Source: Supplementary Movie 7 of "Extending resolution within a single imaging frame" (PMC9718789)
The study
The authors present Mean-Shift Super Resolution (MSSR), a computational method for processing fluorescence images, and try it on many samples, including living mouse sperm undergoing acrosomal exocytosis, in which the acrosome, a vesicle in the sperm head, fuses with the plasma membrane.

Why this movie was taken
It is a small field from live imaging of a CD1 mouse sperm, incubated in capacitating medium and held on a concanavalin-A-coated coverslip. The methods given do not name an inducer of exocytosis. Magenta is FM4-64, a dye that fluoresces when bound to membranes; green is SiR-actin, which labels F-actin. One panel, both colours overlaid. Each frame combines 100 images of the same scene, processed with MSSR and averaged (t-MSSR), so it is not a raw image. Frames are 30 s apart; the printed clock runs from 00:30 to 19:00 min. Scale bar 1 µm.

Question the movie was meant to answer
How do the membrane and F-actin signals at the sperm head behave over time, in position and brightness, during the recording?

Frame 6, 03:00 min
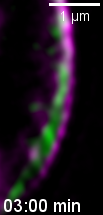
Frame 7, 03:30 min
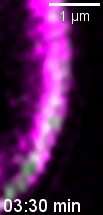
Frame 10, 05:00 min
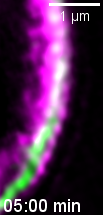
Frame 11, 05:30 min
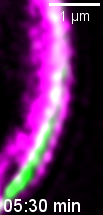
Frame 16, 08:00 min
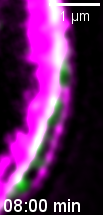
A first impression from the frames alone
The actin cable peaks as the membrane beneath it becomes dye-accessible, then is lost first from its outer face. Frames: SiR-actin rises through 03:00-05:30 with no dip at dye entry. The lower cable is strongest at 05:00-05:30, just as FM4-64 labels its inner side, and from 06:00 the face toward the outer contour thins and breaks up while the inner-membrane strand persists. Established knowledge: a simple barrier model expects cortical actin to clear before fusion. In other secretory cells actin can coat vesicles after they fuse. Inference: this may be a post-fusion coat on the acrosomal membrane, or calcium-driven assembly, followed by local disassembly. Better SiR-actin entry through a leaky membrane could mimic the rise, but does not easily explain the one-sided loss.

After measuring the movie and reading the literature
Actin signal strengthens, then retreats inward, during exocytosis
In one mouse sperm (1 of 1 filmed), the actin-dye band under the head surface brightened around the time a membrane dye flooded in and then faded over minutes, dimming sooner on its outer side; why it did so was not tested.

When a mouse sperm releases its acrosome, its outer membranes break up and the inner acrosomal membrane becomes the new surface. The reader saw the actin band strengthen as membrane dye arrived, then lose its outer face first. This rests on one cell (1 of 1), with no independent repeat. The tests that would show a cause (second actin reporter, single-dye controls, raw images, fusion marker, inhibitors, unreacted sperm) could not be run.

What is seen: in the averaged movie, green in the lower stretch climbs to a plateau at 05:00-06:00 and falls by two thirds by the end. The large FM4-64 jump is earlier, at 03:30, so the peak follows it by about two minutes. From 05:30 to 07:00 the outer zone loses 43% and the inner zone 1%. The whole band also shifts inward and narrows, so 'retreat' describes it better than erosion of one face.

What counts against it: the single-frame versions of the same recording disagree in part. S5 and S4 dip after the dye jump, the early doubling of green is small in S5 and absent in S4, and S5 does not resolve the outer loss before about frame 20. The green-to-outer-membrane distance was already 13.5 px before the dye jump; only frames 16 onward clearly exceed that. The averaged ratio change is about two standard errors. The head shifts at 03:30 and several regions brighten together, so focus, motion or permeability may shape the rise. Red is clipped on the inner side, and MSSR brightness is not linear. Bleed-through does not explain the one-sided change in the averaged movie, since subtracting the late profile leaves it, but could feed the late strand. Ventral green also falls, so bleaching may contribute.

My preferred reading (about 45%, inferred) is ordinary: existing cortical actin is lost as the outer membranes detach, and the remaining signal lies nearer the inner membrane. A post-fusion coat (about 10%) is neither shown nor excluded.

The paper shows the images (Fig. 9b, S33, S34) and says actin ends between membranes, without a plot, peak timing or outer-first loss. The nearest paper opened describes sperm actin build-up then breakdown before the reaction. What is left as new is the later peak and outer-side dimming in one sperm. The 2018 live-sperm study could not be opened and may already contain it.

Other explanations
1. Focus, motion, permeability or processing makes much of the rise (about 30%). FOR: at f7 red jumps even in the midpiece (48 to 92), hook green nearly doubles (28 to 52), ventral green rises 66 to 87, and the head shifts; the f6 doubling is not reproduced in single frames. AGAINST: in S7 green rises 32% over f7-11 while red is nearly flat until f10; SiR-actin was preloaded about 70 min and kept in the medium, although altered permeability is not excluded.
2. FM4-64 bleed-through makes the late inner strand (about 20% as a major part). FOR: green drifts toward the brightest, clipped red. AGAINST: about 30% of clipped-red pixels at f12-20 have green <10; late outer-strand green/red is 0.10; subtracting the late profile keeps the one-sided change (0.52 at f11, 0.26 at f14). No single-dye control exists.
3. Post-fusion actin coat (about 10%). FOR: peak after the dye jump. AGAINST: green was rising before it; no pore marker; the mammalian outer acrosomal membrane is shed.
4. Calcium-driven assembly (about 10%): untested.
5. Bleaching alone (<10%): would not be one-sided within 90 s, but may add to the slow fall.
Rivals overlap and need not sum to 100%.

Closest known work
Nearest paper opened: PMC10707520 (passages): sperm actin builds during capacitation and is broken down before the acrosome reaction. Same: build-up then loss. Left as new, if real: in 1 sperm the signal peaks after the main membrane-dye jump and dims sooner on its outer side.
Not readable: Romarowski et al. 2018 J Cell Sci, live super-resolution of mouse sperm actin during exocytosis (title seen; a guessed id was not in the open collection). It is probably closest and may already report this.
PMC9142561 (opened): RAC1/PAK4/cofilin control of head actin needed for exocytosis; not this time course.
PMC8708559 (opened): cryo-ET of acrosome swelling and outer-membrane rupture in pig sperm; membrane geometry, not this actin change.
PMC4686765 (opened, abstract passage): apical actin removed at fusion and rebuilt on vesicle membranes in a secreting organ; different cell, mechanism tested.
PMC6747110 and PMC4359923 (abstracts only): model of actin loss in the acrosome reaction; actin coats on fused lung vesicles.

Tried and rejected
Pure crosstalk: rejected for the rise and the one-sided change in S7, not for the late residue. Rigid drift: 3-4 px at f7 explains part of the shift then; later landmark drift (about 1-2 px) is smaller than the 6.5 px inward move. Bleaching within a burst: green does not fall in S9 (29.9 to 33.1), but does slightly in S8 (9.4 to 8.7). Midpiece bleach control on preselected pixels was jumpy and is not relied on. Upper stretch as a control: it changes too, later. 'No dip' and the pre-dye doubling as general facts: dropped, because S4 and S5 disagree.

